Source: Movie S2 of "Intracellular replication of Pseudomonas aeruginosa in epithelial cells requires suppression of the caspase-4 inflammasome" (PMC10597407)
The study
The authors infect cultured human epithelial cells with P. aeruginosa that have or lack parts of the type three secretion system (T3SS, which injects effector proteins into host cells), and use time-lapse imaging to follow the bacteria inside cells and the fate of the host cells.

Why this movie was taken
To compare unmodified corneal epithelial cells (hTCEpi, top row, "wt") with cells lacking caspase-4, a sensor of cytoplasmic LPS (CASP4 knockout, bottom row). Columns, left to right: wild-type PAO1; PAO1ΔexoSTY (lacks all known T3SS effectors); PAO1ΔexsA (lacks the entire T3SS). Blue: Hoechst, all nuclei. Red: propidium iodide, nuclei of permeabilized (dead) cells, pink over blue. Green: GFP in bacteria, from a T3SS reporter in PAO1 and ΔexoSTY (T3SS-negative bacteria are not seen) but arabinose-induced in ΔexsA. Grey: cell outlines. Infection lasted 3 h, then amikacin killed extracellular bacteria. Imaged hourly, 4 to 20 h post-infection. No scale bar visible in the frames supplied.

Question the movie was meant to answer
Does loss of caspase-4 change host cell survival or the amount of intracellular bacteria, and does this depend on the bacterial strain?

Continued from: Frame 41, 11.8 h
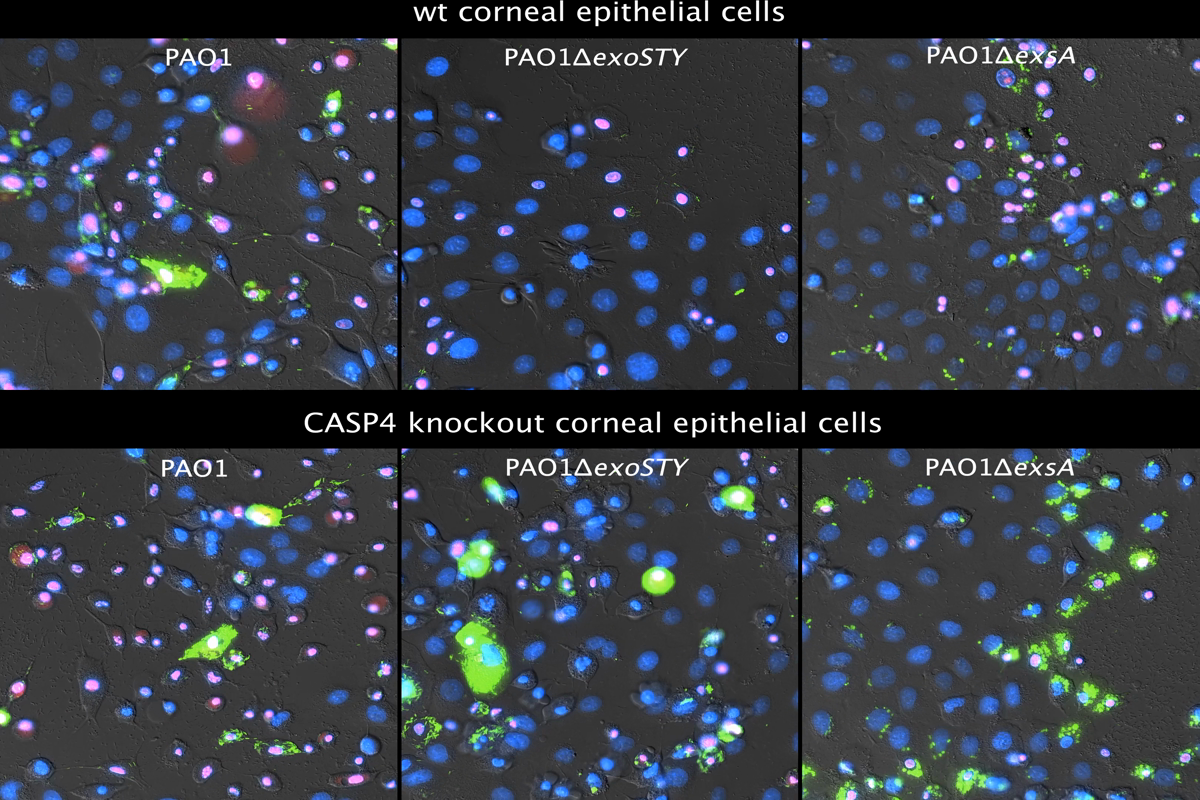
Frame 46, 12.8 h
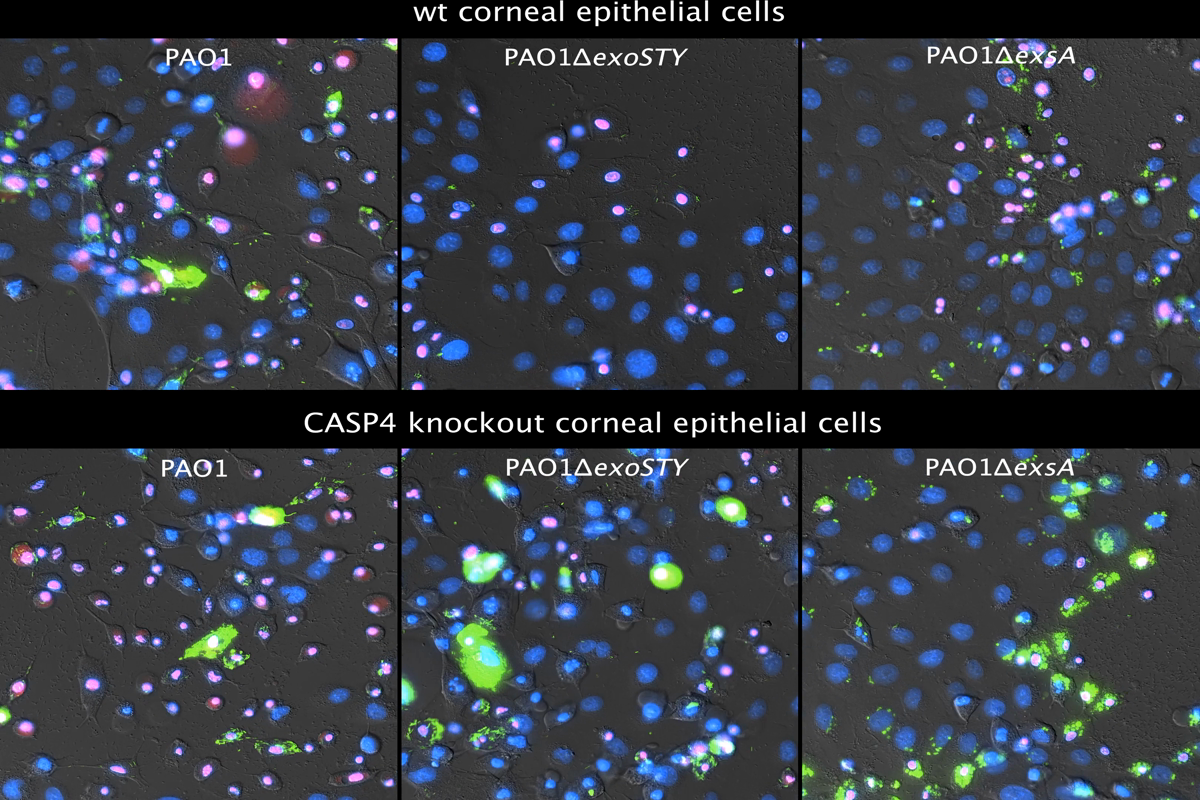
Wild-type survivors are completing divisions with ΔexoSTY and entering mitosis even with PAO1. In the ΔexoSTY field, the metaphase cell and the close pair of rounded bodies have each been replaced by two small, intact nuclei in flat cytoplasm. In the PAO1 field, a cell without obvious bacteria has rounded around a sharp metaphase plate. Effector-bearing bacteria therefore do not stop the cell cycle in every cell near them.

The wild-type cell ringed by retraction fibres has re-extended only partly, into a triangle. Its nucleus stays condensed, with a small fragment alongside, so injury remains likelier than recovery. A previously rounded cell in that field has become permeable, so delayed death continues among survivors with few visible bacteria.

In the knockout, another ΔexoSTY-loaded host has drawn in its lobes to become round, while a neighbouring host has become blurred and irregular, probably lifting off. The sphere remains packed, consistent with weak attachment and a largely continuous membrane.

ΔexsA-bearing knockout cells are failing one after another along the free edge. Two more have clearly stained nuclei beside persisting bacterial clusters, and another has become a hazy, rounded body with dimmer GFP. Caspase-4 loss therefore does not prevent injury there.

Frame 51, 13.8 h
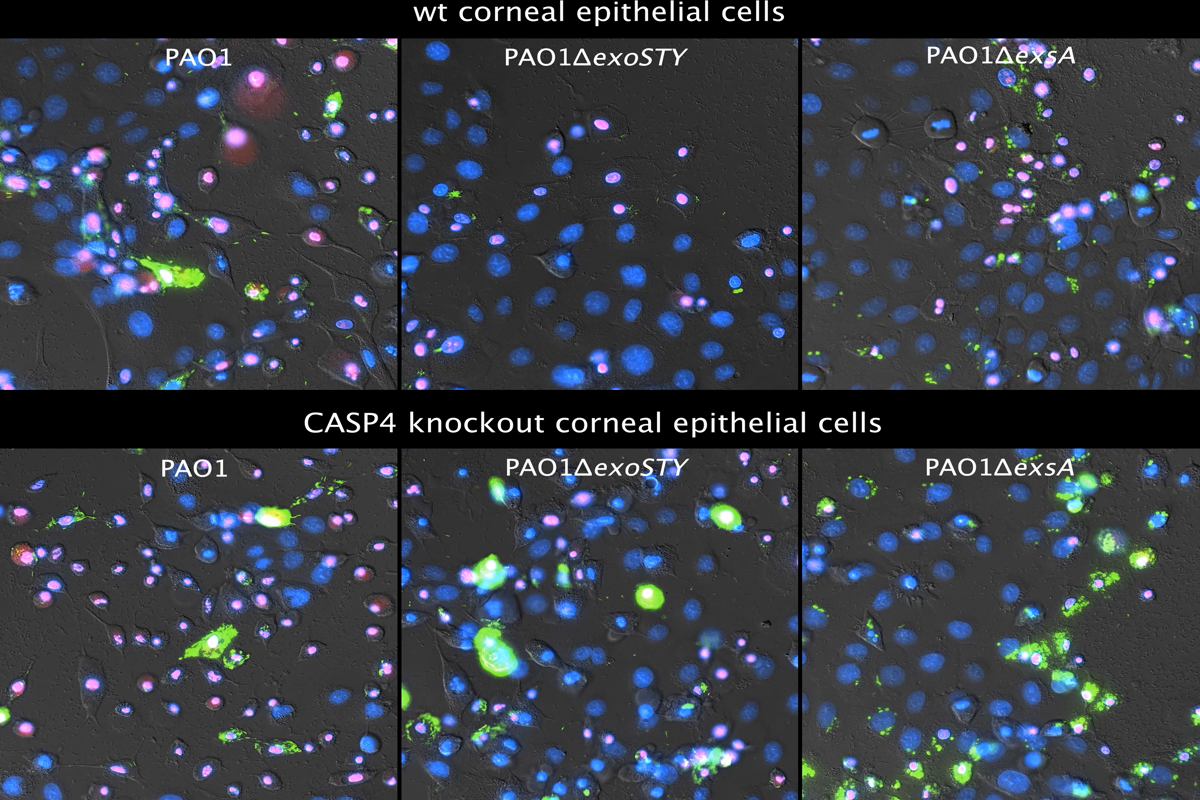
The largest ΔexoSTY-loaded host in the knockout has collapsed abruptly. With its smaller neighbour, it now covers only about 60% of the area the bacteria occupied an hour ago, as a compact, rounded mass. Most bacteria remain packed inside, so the host's adhesion and cytoskeleton probably failed before its contents were released. The spherical host has also shrunk and shifted while staying full, whereas a smaller, blurred host has lost most of its GFP, perhaps by detaching or leaking.

In wild-type cells, a large nucleus with a ΔexoSTY bacterium beside it has shrunk and taken up propidium iodide. Here permeabilization follows a very light bacterial load, as expected for LPS sensing by caspase-4, though one cell cannot prove it. Two other nuclei, one beside a growing patch and one beside the lone bacterium, have shrunk while still excluding the dye, possibly the same fate at an earlier stage.

Wild-type PAO1 survivors have divided, with two small nuclei replacing the metaphase plate, but a flat cell there has begun to stain with propidium iodide. Wild-type ΔexsA survivors also cycle: at least three have rounded up with metaphase-like plates. ΔexsA bacteria stay punctate, but another knockout host has turned hazy and rounded.

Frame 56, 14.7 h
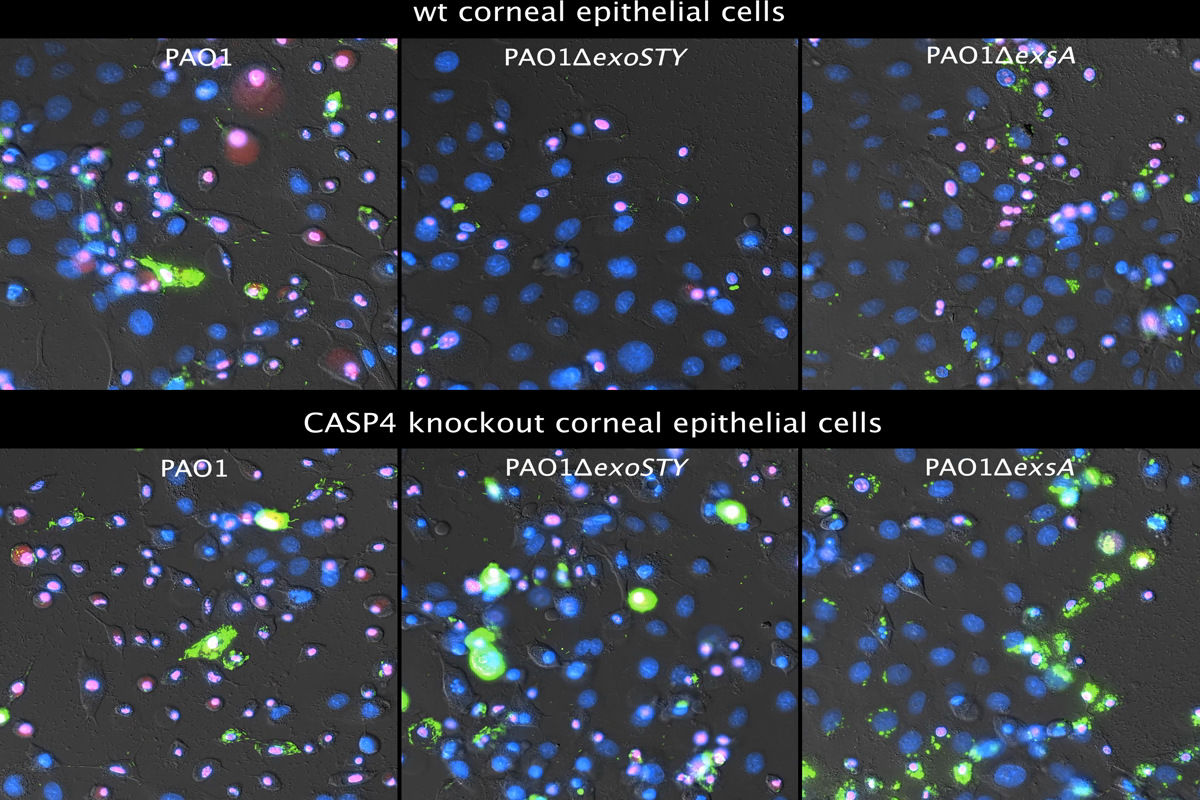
Wild-type cells holding even small ΔexoSTY populations are dying, while uninfected-looking neighbours probably restore the sheet. One patch has become denser beside a nucleus that shrank an hour ago and now takes up propidium iodide, and the small nucleus beside a lone bacterium has followed. Nuclear shrinkage came before permeabilization in both, and bacterial growth was cut short rather than absent. The triangular cell has now ballooned into smooth blebs around a round, condensed nucleus that still excludes the dye, which weighs against recovery.

In the wild-type ΔexsA field, the metaphase-like cells have lost their rounded outlines and plates, and flat cells with intact nuclei occupy that area, as expected after division.

In the ΔexoSTY-infected knockout, the large collapsed host has tightened into a round body beside its smaller packed neighbour. A second loaded host has shrunk around its bright nucleus, while two blurred hosts have lost much of their GFP. Separate rods now dot the surroundings more clearly, so some of that loss may be leakage or escape; detachment or amikacin killing could also contribute.

PAO1 bacteria barely change, but a wild-type cell there now shows a propidium iodide haze across its cytoplasm, as in lysis.

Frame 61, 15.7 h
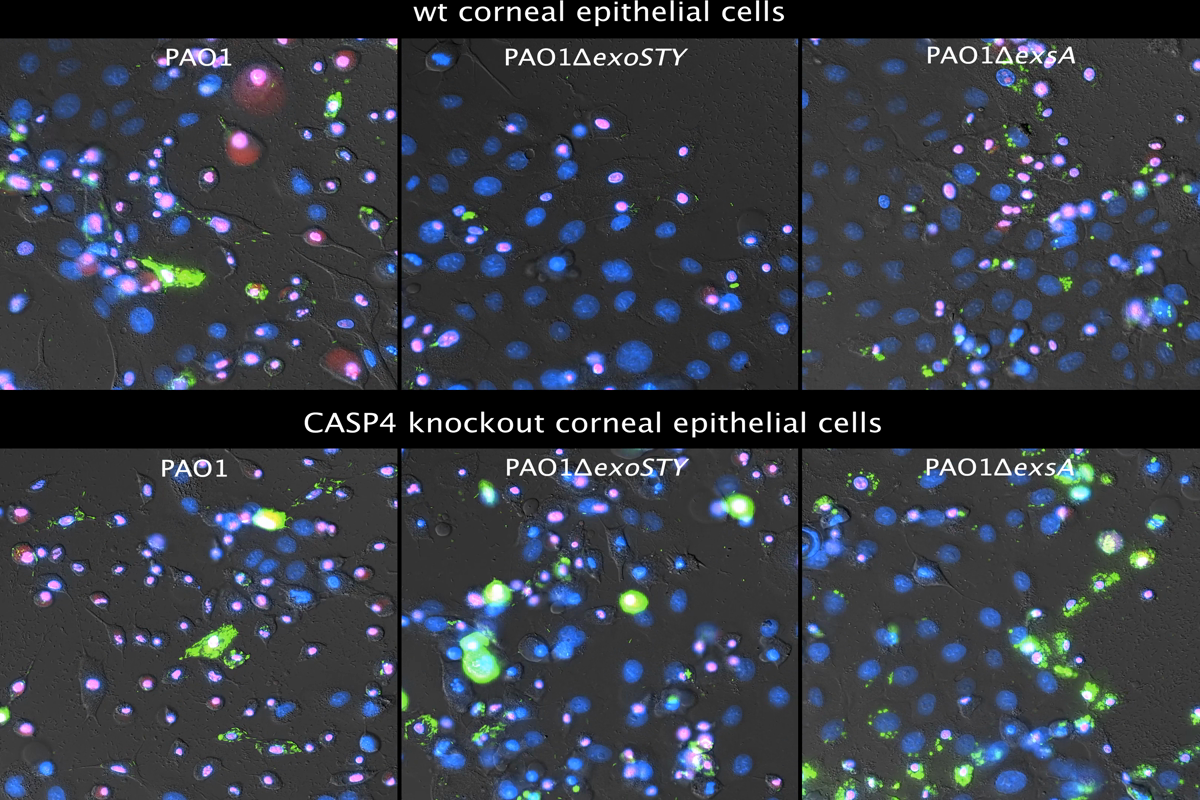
Caspase-4-deficient cells now show membrane failure both with and without a heavy bacterial load. In the ΔexoSTY-infected knockout, a small nucleus below the packed sphere has taken up propidium iodide with few bacteria beside it, and an elongated nucleus nearer the top of the field probably has too. A blurred host between the large bacterial masses has given way to scattered rods among permeable nuclei, suggesting breakdown and bacterial release, although a focus change could contribute. The large masses remain full but barely grow. A nearby flat cell has shrunk into a body with radial projections around a condensed nucleus. A wild-type cell that took this form later blebbed and ballooned, so this is probably early death by a route that does not need caspase-4.

In the wild-type ΔexoSTY field, a flat cell at the sparse edge has rounded around condensed, bar-like chromatin, so survivors keep entering mitosis. With PAO1, a wild-type cell beside heavily loaded, permeable hosts has also condensed its chromatin into a bar, probably mitosis, while the cell with a propidium iodide haze stains more strongly. In the wild-type ΔexsA field, several cells have rounded with compact nuclei near bacterial puncta, which could be injury or division.

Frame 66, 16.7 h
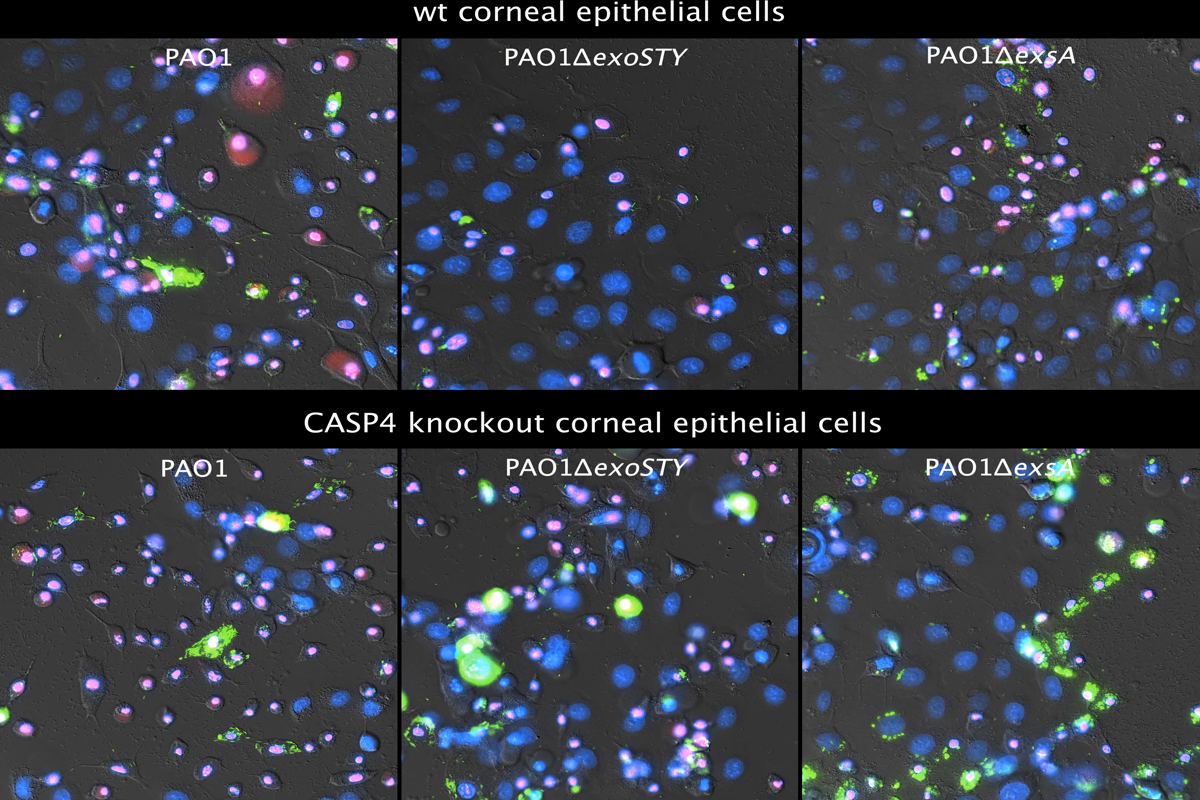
Wild-type survivors are still cycling, while loaded knockout hosts persist without expanding. In the wild-type ΔexoSTY field, the cell with the largest nucleus has rounded, leaving thin attachments to its neighbours, and that nucleus has condensed into a compact bar that excludes propidium iodide. This looks like mitosis, perhaps in a cell with extra DNA. At the sparse edge, the earlier bar-like chromatin has gone and two smaller intact nuclei lie nearby, as expected after division. The wild-type PAO1 cell with condensed chromatin is now rounder, its chromatin still plate-like and unstained by propidium iodide. Mitosis is the likelier reading, though lasting across two hourly images it seems slow.

In the ΔexoSTY-infected knockout, the packed sphere has shrunk a little and the large mass stays full, so the bacteria remain mostly enclosed. The shrunken cell with projections is now triangular, but its nucleus stays small and bright, so partial re-extension does not show recovery. Near the top of the field, at least one more nucleus with few visible bacteria appears permeable.

In the ΔexsA knockout, more nuclei in crowded areas have taken up propidium iodide, so death there continues without the T3SS or caspase-4. ΔexsA bacteria stay punctate in both genotypes.

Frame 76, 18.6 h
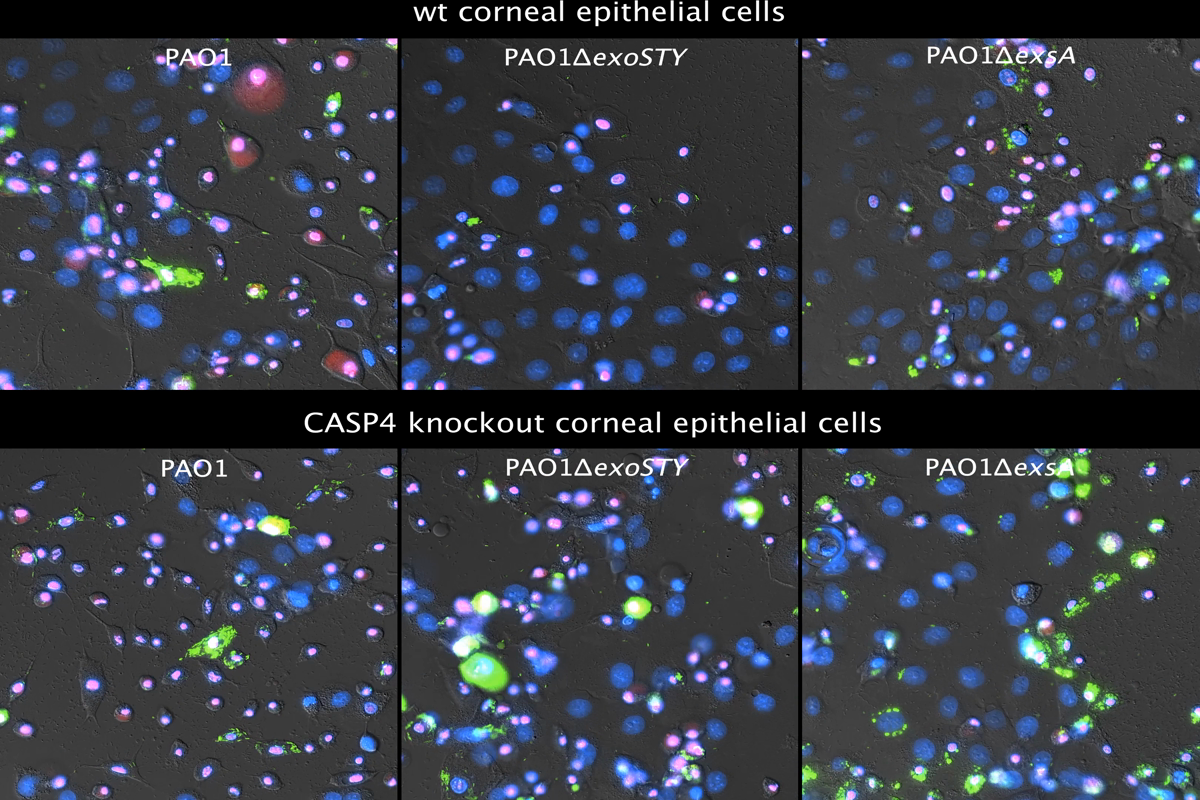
Cells are still dividing beside dying ones. In the wild-type ΔexoSTY field, the large rounded cell has been replaced by two flat-lying, intact nuclei. Another nucleus there first separated into two compact chromatin plates and then, within an hour, became two small daughter nuclei. In the wild-type PAO1 field, the long mitosis has ended in a flat cell area with two small nuclei. In the ΔexsA knockout, a rounded cell has flattened into two adjoining nuclei, each with bacterial puncta beside it, so a lightly infected knockout cell has probably divided too.

In the ΔexoSTY-infected knockout, the largest packed host first bulged on one side, then became a smooth oval separated from its smaller neighbour, whose nucleus stays white and saturated. The large host's nucleus still lacks an obvious propidium iodide signal, so the bulge was probably cortex giving way rather than rupture. The triangular cell has ballooned, its nucleus still excluding the dye. In wild type, the cell that had earlier ballooned now takes up propidium iodide faintly, so both genotypes follow this course.

More ΔexsA-infected knockout nuclei have become permeable. Elsewhere in that field a crescent-shaped nucleus encircles a rounded inner body, probably one cell engulfed by another.

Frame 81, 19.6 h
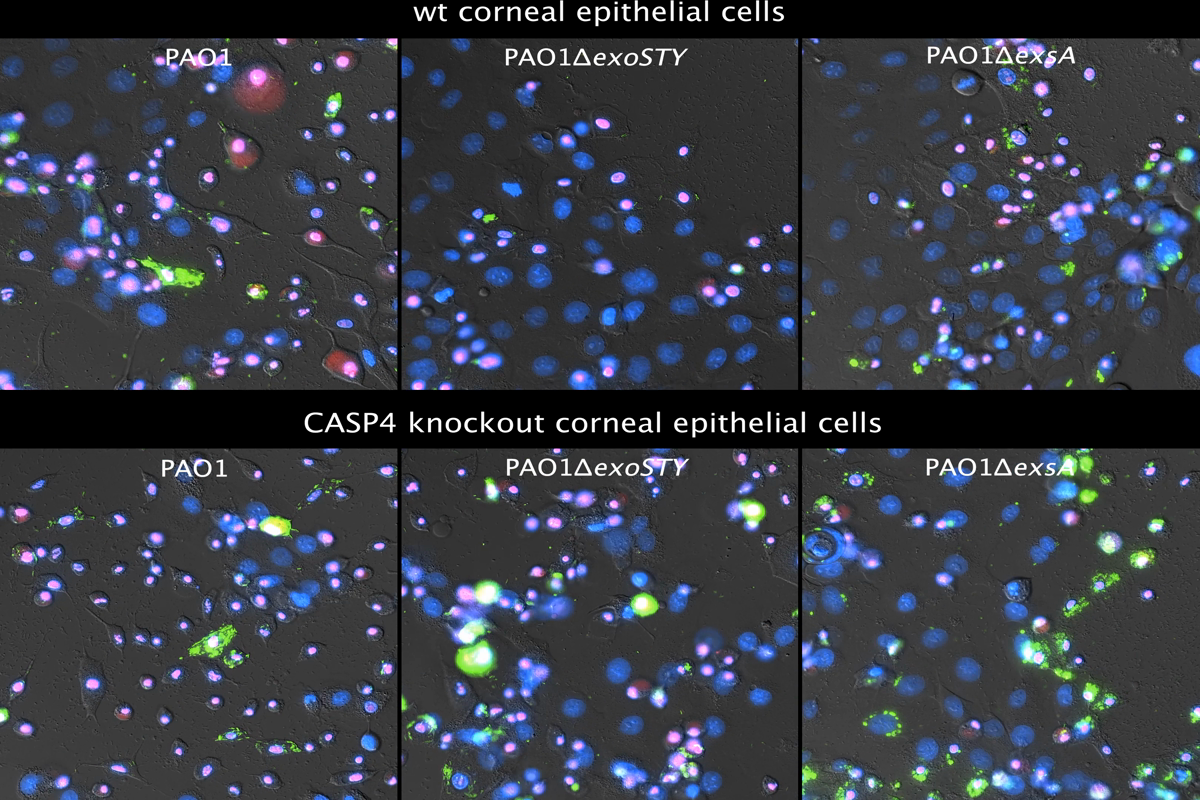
Caspase-4-deficient hosts are losing volume and, in places, membrane integrity, while some wild-type survivors probably enter mitosis. In the ΔexoSTY-infected knockout, the largest packed host has shrunk from a broad oval to a smaller, rounder body with a much brighter, whitened nuclear region, and separate rods now lie just outside it. This probably marks membrane failure with some bacterial loss, although overlapping signals and lift-off make permeabilization uncertain. The ballooned cell with few visible bacteria has now taken up propidium iodide, completing a course of collapse, partial re-extension, ballooning and leakage over about four hours. Below, a less loaded cell has a clear propidium iodide haze, as in lysis.

In the ΔexsA-infected knockout, a nucleus with few visible bacteria has become permeable, so late death there needs neither the T3SS nor caspase-4. Yet another host keeps its ring of bacteria around an intact nucleus, consistent with long-lived vacuolar residence.

A wild-type cell in the ΔexsA field has rounded around a metaphase-like plate. With ΔexoSTY, a large wild-type nucleus has become compact and irregular while excluding propidium iodide, probably early mitosis, though injury remains possible. PAO1 fields barely change.

